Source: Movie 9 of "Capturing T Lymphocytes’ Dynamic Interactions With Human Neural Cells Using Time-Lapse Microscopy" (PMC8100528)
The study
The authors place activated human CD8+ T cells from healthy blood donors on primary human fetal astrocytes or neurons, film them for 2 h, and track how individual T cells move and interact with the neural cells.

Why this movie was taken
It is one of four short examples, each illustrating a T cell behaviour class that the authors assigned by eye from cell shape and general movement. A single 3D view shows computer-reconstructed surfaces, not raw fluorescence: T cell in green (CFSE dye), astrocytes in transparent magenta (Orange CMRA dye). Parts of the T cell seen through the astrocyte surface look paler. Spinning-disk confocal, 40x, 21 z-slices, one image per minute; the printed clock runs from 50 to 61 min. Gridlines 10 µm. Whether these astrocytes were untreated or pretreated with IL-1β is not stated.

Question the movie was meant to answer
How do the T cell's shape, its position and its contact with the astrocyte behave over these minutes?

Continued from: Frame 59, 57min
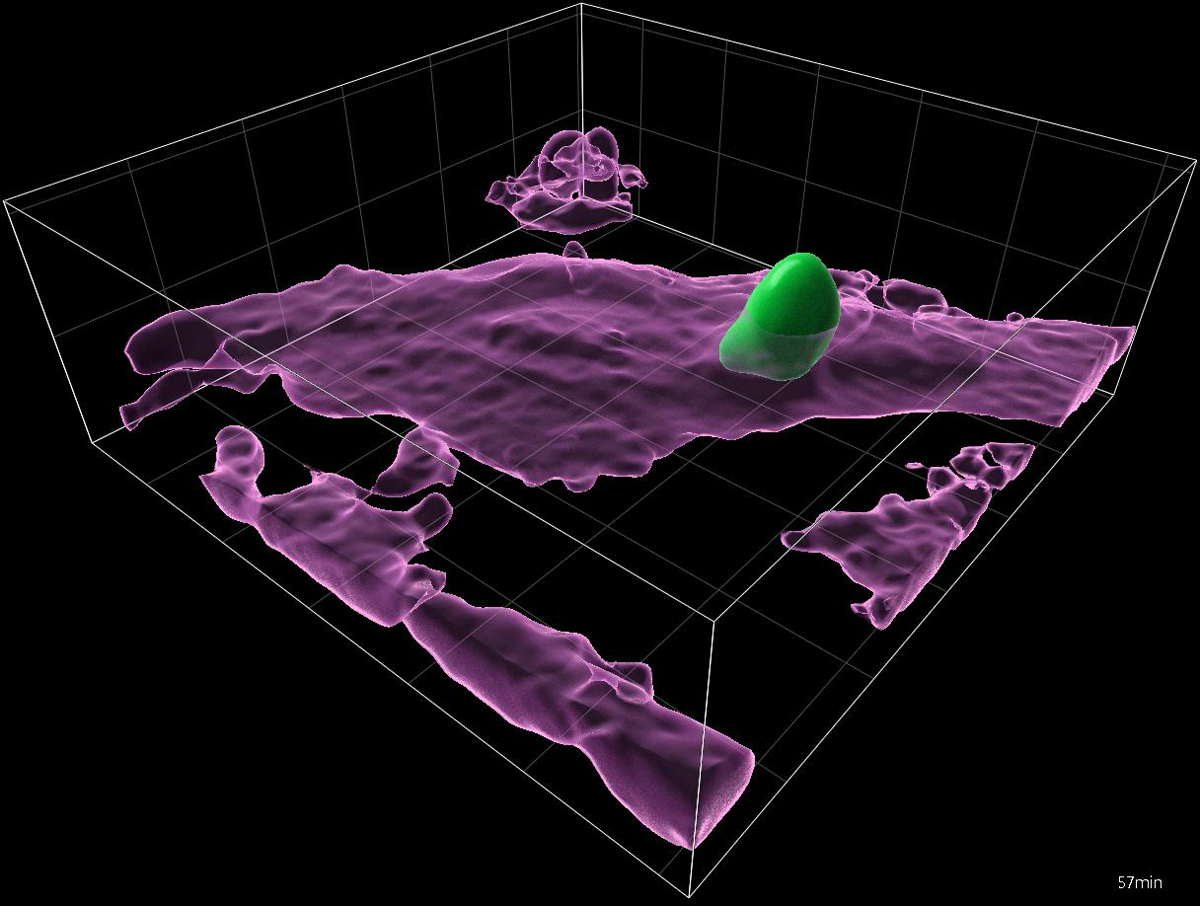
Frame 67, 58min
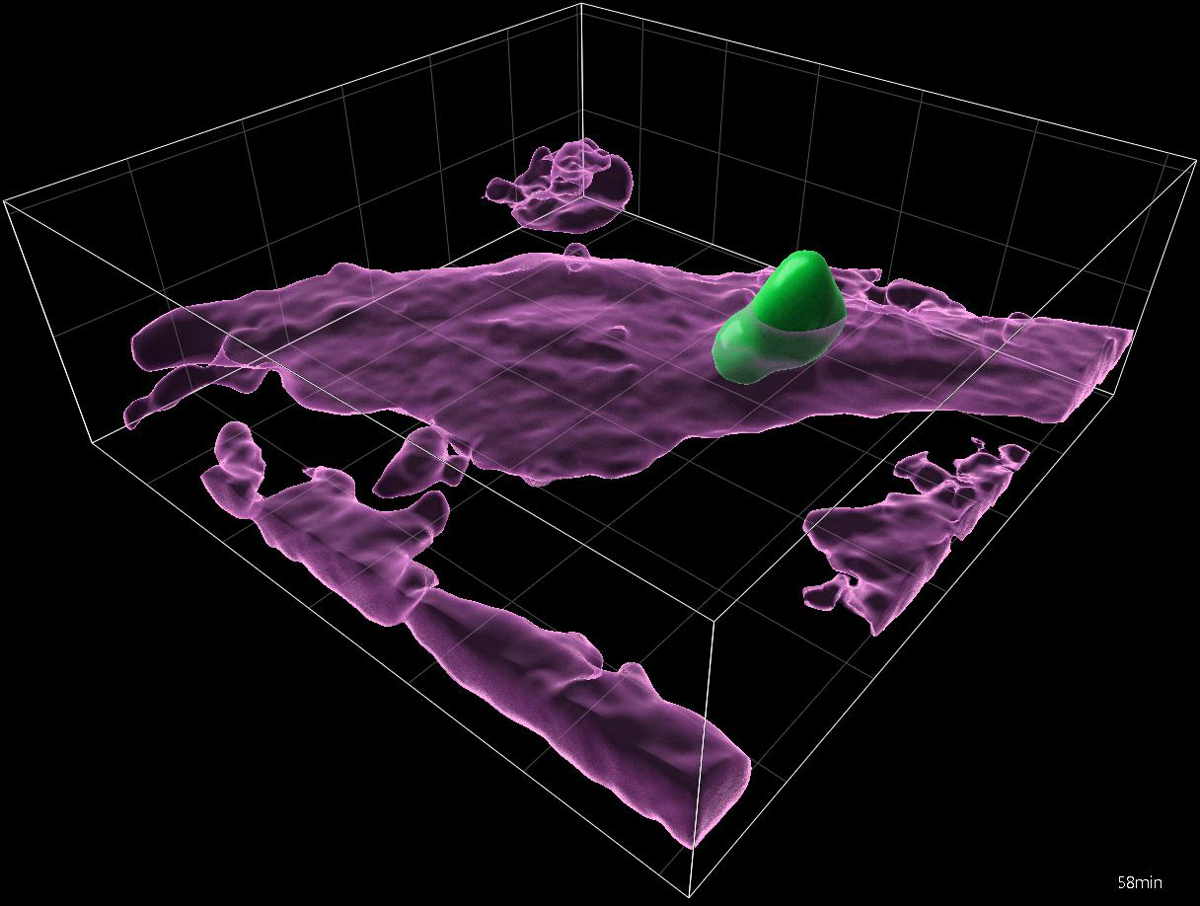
The T cell keeps and enlarges its third protrusion, the first time a distinct basal lobe has lasted into a second frame rather than being drawn back. The lobe toward the astrocyte's broad body has thickened and rounded, though its tip advances by less than 1 µm, and a shallow waist now separates it from the upper body, which narrows into a cone. Nearly half of the cell, including the lobe, shows paler through the astrocyte.

The base beneath the main body lifts slightly as the lobe fills, so cytoplasm is probably being squeezed into the lobe by cortical contraction, with actin assembly or new adhesions stabilising it; a persistent bleb is still possible. The cell is now more clearly polarised, but its top stays put and the opposite flank bulges slightly toward the process, so it is stretching in place rather than crawling.

The main astrocyte remains intact, and the changing outlines of distant fragments fit threshold flicker.

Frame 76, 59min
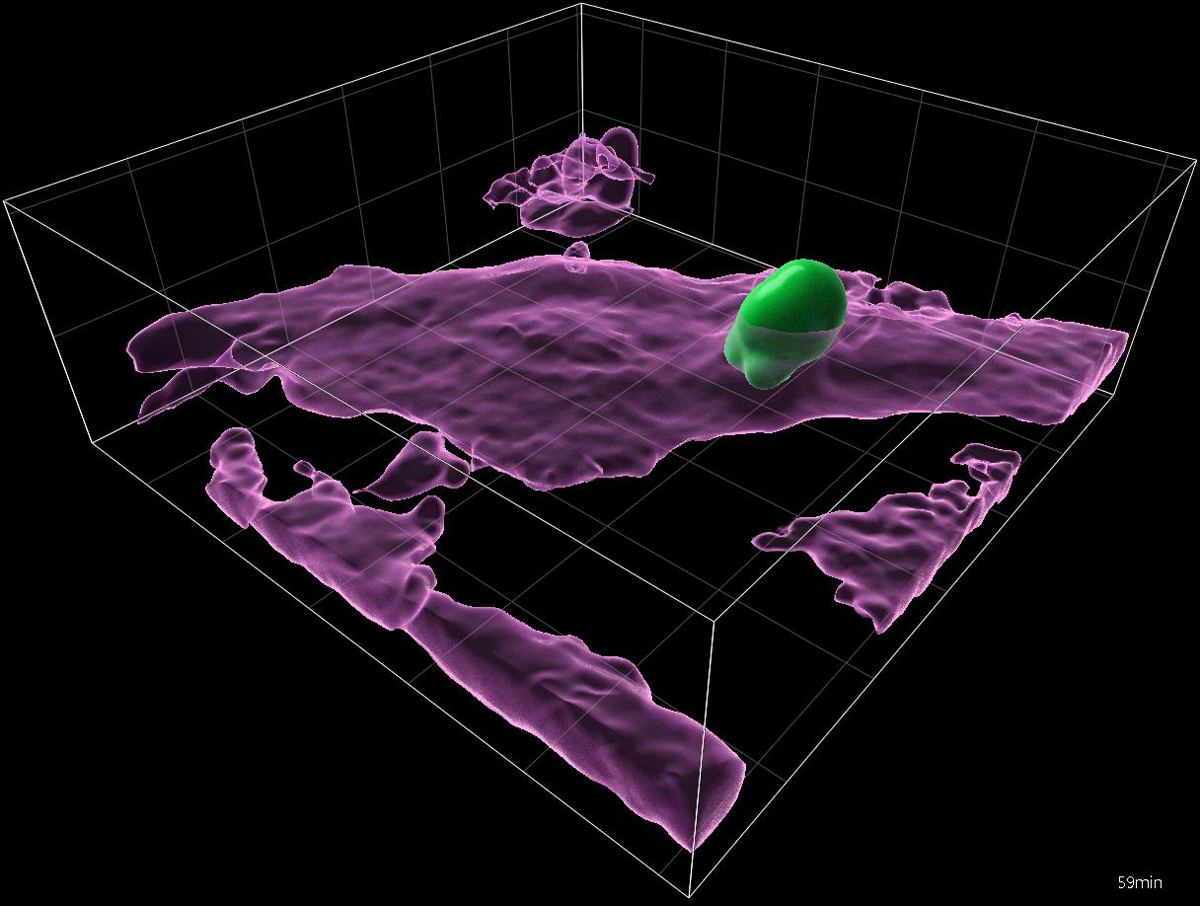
The T cell breaks up its third protrusion instead of turning it into a leading edge. The thick lobe toward the astrocyte's broad body shrinks back by about 1 µm and its waist fills in. Two smaller blunt bumps replace it, one still facing the broad body and one pointing down, with a cleft between them, much like the forked base at 54 min. Meanwhile the conical top swells into a smooth dome and settles by less than 1 µm.

Cytoplasm has probably flowed from the lobe back into the upper body as actin support or adhesion at its tip weakened, while a new protrusion site started nearby; one bleb collapsing as others form remains possible. The polarity seen at 58 min was therefore short-lived. Unlike the retractions at 53 and 55 min, this one leaves the overlap nearly intact, with a little under half the cell still paler through the astrocyte, so the T cell is rearranging its contact rather than releasing it.

The main astrocyte stays continuous, with no visible injury.

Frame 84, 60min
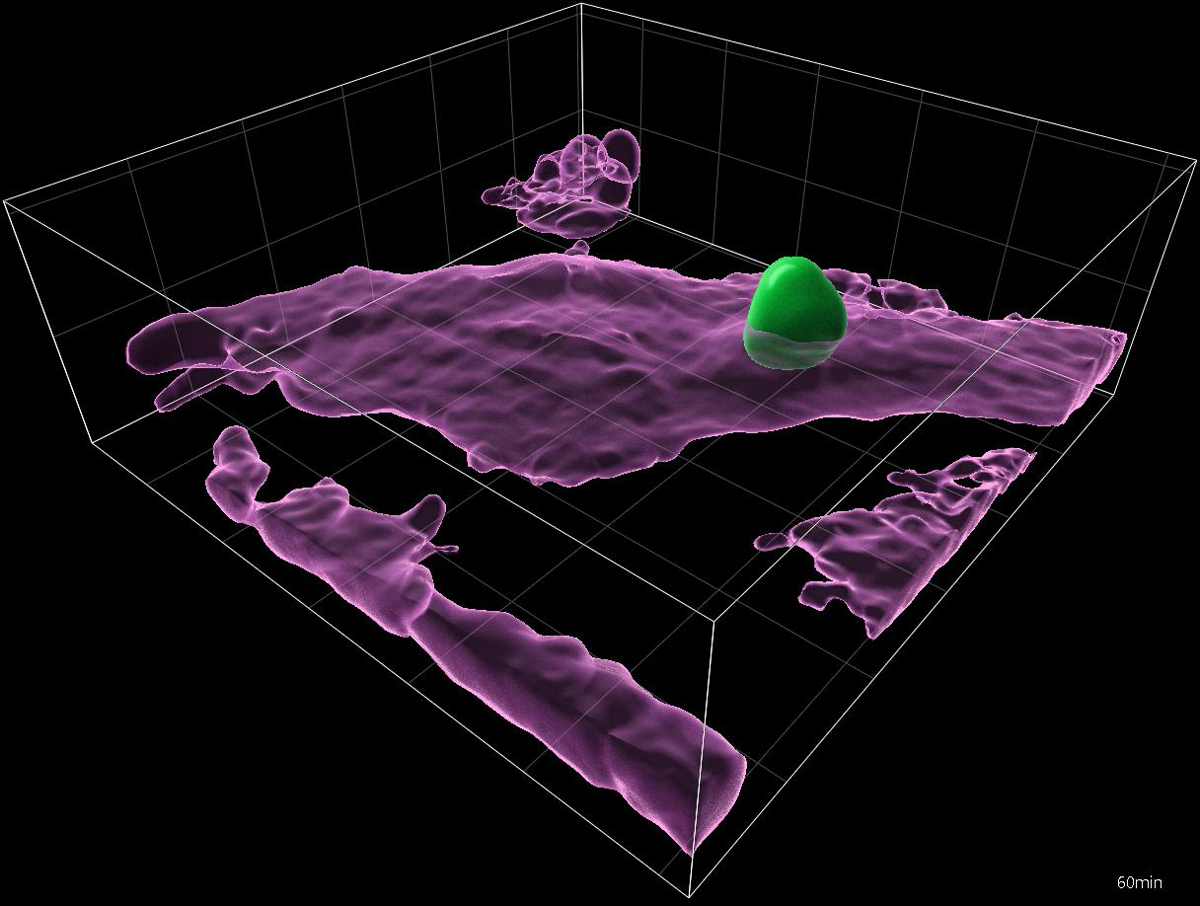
The T cell ends its third round of probing by withdrawing both basal bumps, so the fork at 59 min was a stage in retraction rather than the start of a new direction. Its base and the flank facing the astrocyte's broad body each pull back by about 1.5–2 µm, while its top rises only slightly and the opposite flank stays put. The cell is now a smooth, compact cone with a broad, rounded base, much like its form at 53 min.

Loss of actin support in the bumps and cortical contraction probably returned their cytoplasm to the body; collapsing blebs remain possible. Only about the lowest quarter to third still shows paler through the astrocyte, so the overlap kept at 59 min has now shrunk. This third round lasted about three minutes, longer than the first two, yet again produced no crawling. Residual overlap at the same site suggests continued attachment.

The main astrocyte's body remains continuous. A piece about 7 µm long beside its edge vanishes whole within the minute, which fits the surface reconstruction dropping a dim or detached part better than retraction. A thin branch at the astrocyte's far end, away from the T cell, has shortened by about 2.5 µm since 58 min, by slow retraction or dimming of its tip.

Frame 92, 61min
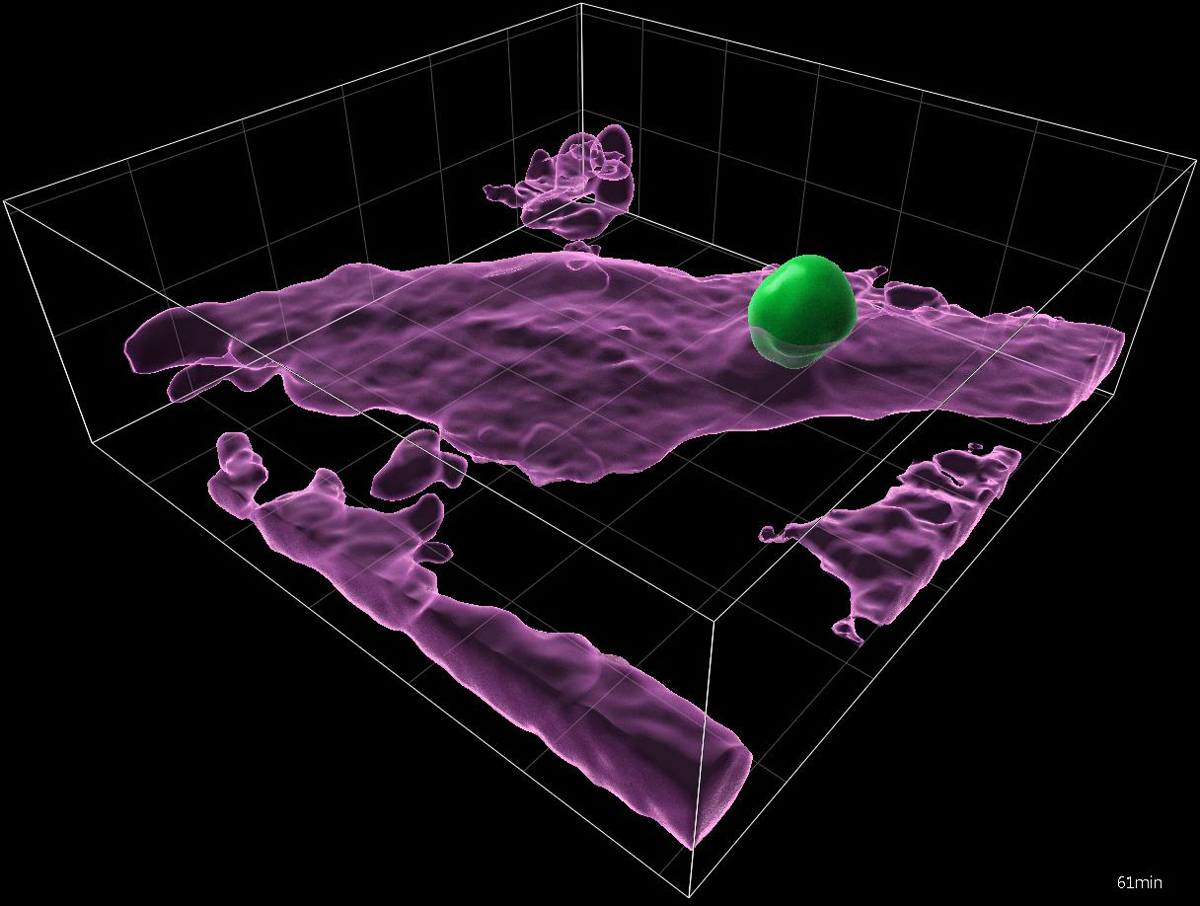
The T cell rounds further instead of starting a fourth push, apparently shifting volume from its base into its upper body. The cone of 60 min becomes almost a sphere: its top broadens, its flank toward the astrocyte's process swells outward by just under 1 µm, and its base narrows without moving deeper. Cortical tension, no longer opposed by a basal protrusion, probably drives this rounding. The slight shift toward the process comes mostly from the shape change and is too small to call crawling.

Roughly the lowest quarter still shows paler through the astrocyte, so contact probably persists, though its narrower base could mean a smaller footprint. Over these 11 minutes the T cell made three rounds of reversible probing, yet its centre stayed within about 3 µm of where it began and ended less than 1 µm away. That fits an anchored, actively sampling cell, but shows neither a synapse nor killing.

The main astrocyte's body remains intact, and the piece near its edge has reappeared, so its absence was a reconstruction flicker. The thin branch at the far end shortens further, by about 4 µm in all since 57 min. That steady change could be ordinary process retraction or fading stain, and nothing links it to the distant T cell.

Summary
An activated CD8+ T cell inspects a surface by extending actin-driven protrusions, gripping through adhesions and pulling back with cortical myosin tension. Here the T cell stays where a fetal astrocyte narrows into a process and remodels its shape without crawling away. It is compact at 50 min, extends a small finger at 51 and a broad basal lobe at 52, then retracts to a cone by 53. It forks into two basal lobes at 54, becomes egg-shaped at 55 and pauses at 56. A third protrusion begins at 57, points toward the astrocyte's broad body and gives the clearest polarity at 58. It breaks into two bumps at 59, is withdrawn at 60, and the cell is nearly spherical at 61. Overlap with the astrocyte generally grows with protrusion and shrinks with retraction. The astrocyte's body keeps its form, without visible injury; only a thin branch at its far end shortens steadily, by about 4 µm from 57 min. Actin, myosin and adhesion molecules were not labelled, so their roles are inferred.

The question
The movie answers clearly for shape and position, but only partly for contact. The T cell repeatedly changes shape while its centre stays within about 3 µm of its start and ends less than 1 µm away: compare the compact forms at 50, 53, 56 and 61 min with the protrusions at 52, 54 and 57–59. Apparent overlap ranges from about a quarter to about half of the cell and never disappears, so contact probably persists. However, one oblique view of thresholded surfaces cannot separate indenting the astrocyte from slipping beneath it or lying behind it, nor measure contact area.

The behaviour matches the authors' legend, which names this class "poking". In later work the same group describes poking cells as pushing pseudopods through the neural cell's membrane and round cells as keeping their shape, and calls both synapse-like because their contacts last (PMC10513376). In the authors' round example, filmed and rendered the same way, the T cells stay smooth and near-spherical over 10 min, so surface reconstruction alone is unlikely to create lobes like these. The lasting contact fits that class, but this movie shows neither membrane crossing, a synapse nor killing.

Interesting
First, the T cell makes three reversible protrusions at irregular intervals. This could be repeated sampling of the astrocyte, or blebbing. On endothelium, T cells palpate with invadosome-like protrusions about 0.2–1 µm deep that turn over in about 20 s (PMC4657048). The lobes here reach about 2 µm, are several µm broad and the last persists over about three minutes, so they look more like whole pseudopods; finer, faster probes would be missed. I am confident of the shape cycles, less so of their cause. Imaging every few seconds with LifeAct and a membrane marker, with Arp2/3 or myosin II inhibition, would separate these.

Second, one of the two lobes at 54 min and the main lobe at 57–59 point toward the astrocyte's broad body. Local adhesion ligand or softer, more open space could bias them. Confidence is low, with one cell and few events. Mapping ICAM-1, blocking LFA-1 and scoring protrusion angles across many cells would test it.

Third, the upper body stays nearly fixed while the base extends, and the astrocyte shows no lasting dent. The T cell may be tethered and pressing elastically, or sliding beneath an edge without pressing. Confidence is moderate for the anchoring and low for the mechanics. Traction or membrane-tension imaging, plus correlative electron microscopy of the contact, could decide.

